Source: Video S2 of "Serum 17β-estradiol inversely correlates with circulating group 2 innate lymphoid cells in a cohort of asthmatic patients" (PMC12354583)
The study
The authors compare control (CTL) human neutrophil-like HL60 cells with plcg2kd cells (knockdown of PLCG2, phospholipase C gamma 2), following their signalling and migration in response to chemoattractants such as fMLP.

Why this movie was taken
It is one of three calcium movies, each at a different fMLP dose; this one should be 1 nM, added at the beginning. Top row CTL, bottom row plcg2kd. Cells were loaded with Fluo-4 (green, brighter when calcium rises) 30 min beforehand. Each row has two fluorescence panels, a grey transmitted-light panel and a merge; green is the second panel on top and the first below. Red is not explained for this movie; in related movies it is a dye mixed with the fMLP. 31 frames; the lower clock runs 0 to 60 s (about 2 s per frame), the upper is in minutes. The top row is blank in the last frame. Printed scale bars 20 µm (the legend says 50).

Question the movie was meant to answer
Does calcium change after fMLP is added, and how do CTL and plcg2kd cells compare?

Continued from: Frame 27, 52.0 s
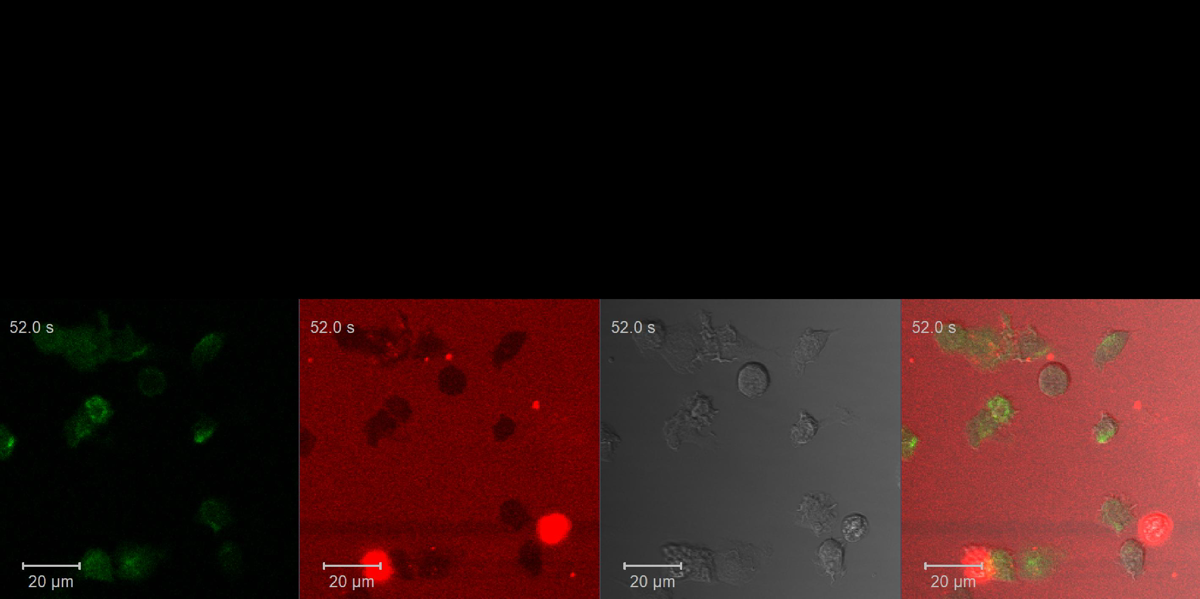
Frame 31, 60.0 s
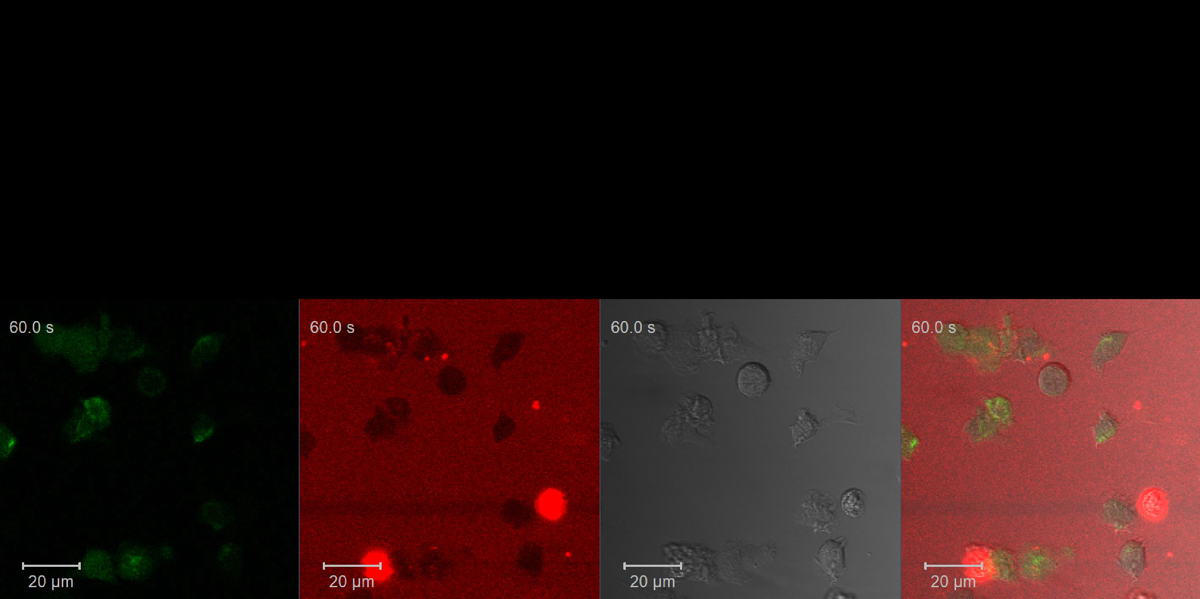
The plcg2kd cells reach 60 s without a second fast, cell-wide Fluo-4 rise. By a matched time one CTL cell had fired again, at 56 s, while no plcg2kd cell did. Losing PLCγ2 could leave too little IP3 to trigger repeat release after the first transient, with PLCβ still able to drive that first one. But only one of about eleven CTL responders fired twice, and roughly ten plcg2kd cells remain, so finding none is weak evidence. The dose of this knockdown recording is also uncertain.

The cells are still remodelling at low calcium. The compacted cell turns from round to angular with fine spikes while its edge patch fades further, so neither a spreading wave nor a sustained local rise followed. The rim-bright cell's partner draws in its lower extension, and the pair's Fluo-4 falls by roughly a sixth rather than rising. Actin can probably be reshaped through Gβγ, PI3K and Rac without a global calcium spike.

The dye-filled cell keeps drifting, about 8 µm in 8 s, still without evidence of crawling.

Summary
HL60 cells read fMLP through FPR1. In neutrophils, Gβγ activates PLCβ, IP3 opens ER stores, calcium enters from outside, and SERCA and plasma-membrane pumps restore rest.

CTL cells began with modest, even Fluo-4. Dye, probably marking fMLP, surrounded them by 4 s. Three cells brightened by 8 s and about nine by 16 s, while close neighbours stayed near baseline. Most early responders recovered gradually by 36–52 s. Two cells fired late, at about 36 and 52 s. One cell fired twice, at 12 and 56 s, the second spike largely falling by 68 s, when the recording ended. This asynchrony suggests each cell crosses its own threshold for regenerative release.

The plcg2kd cells rose almost together just after dye arrival, most of them severalfold over a dim start. The large round cell, whose silhouette stayed constant, reached about four times its start at 10 s and was nearly back by 34 s. Shifts in optical section and cell flattening shaped many later changes. No intact cell fired a second cell-wide rise up to 60 s, although ruffling, tail thinning and spreading continued. Dye-filled cells were probably leaky and are poor evidence of signalling.

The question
The movie answers partly. Calcium changes in both populations. In CTL, Fluo-4 is modest at 0 s, very high in a subset at 20 s (0.333 min), and mostly lower by 52 s (0.866 min). In plcg2kd it is dim at 0–2 s, raised in most visible cells by 4 s, peaks in the round cell at 10 s and has largely fallen there by 34 s. So the knockdown does not abolish the first calcium response. Whether it weakens that response cannot be measured here: CTL peaks exceed the display range, baselines differ, frame intervals differ, and many plcg2kd cells leave the field. The dose is also uncertain, because the same plcg2kd recording is used as the knockdown row of the 10 nM movie. The visible contrasts are staggered versus nearly synchronous onset, and a repeat spike seen only in one CTL cell. In the companion 0.1 nM movie, CTL cells show no comparable bright rises after dye arrives, which argues against the addition alone causing them, though a vehicle control is still missing.

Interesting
1. CTL neighbours in nearly even dye split into strong and weak responders, and one responder spiked twice about 44 s apart. FPR1 number or differentiation could set each threshold, and store refilling could time the repeat. The split is clear; its cause is unknown. Measure surface FPR1 and calcium in the same cells across doses for several minutes, including vehicle.

2. Many plcg2kd cells seen at 0 s are gone by 10 s, whereas CTL here loses few. An adhesion defect is tempting, since PLCγ2 acts downstream of neutrophil integrins (PMC3827506). But the CTL field of the 10 nM movie also empties within 2 s of addition, so flow is probably enough, and loss may bias the surviving sample. Confidence in an adhesion defect is low. Test detachment under calibrated shear and PLCG2 rescue.

3. Several plcg2kd cells carry rim-like or patchy Fluo-4, and one edge patch faded without spreading, whereas the round plcg2kd cell and CTL responders brightened throughout. Local release may sometimes fail to propagate, or dye and focus may be uneven. The pattern is moderately clear; its meaning is uncertain. Use ratiometric volumetric imaging, with IP3 uncaging to test whether release downstream of PLC is intact.

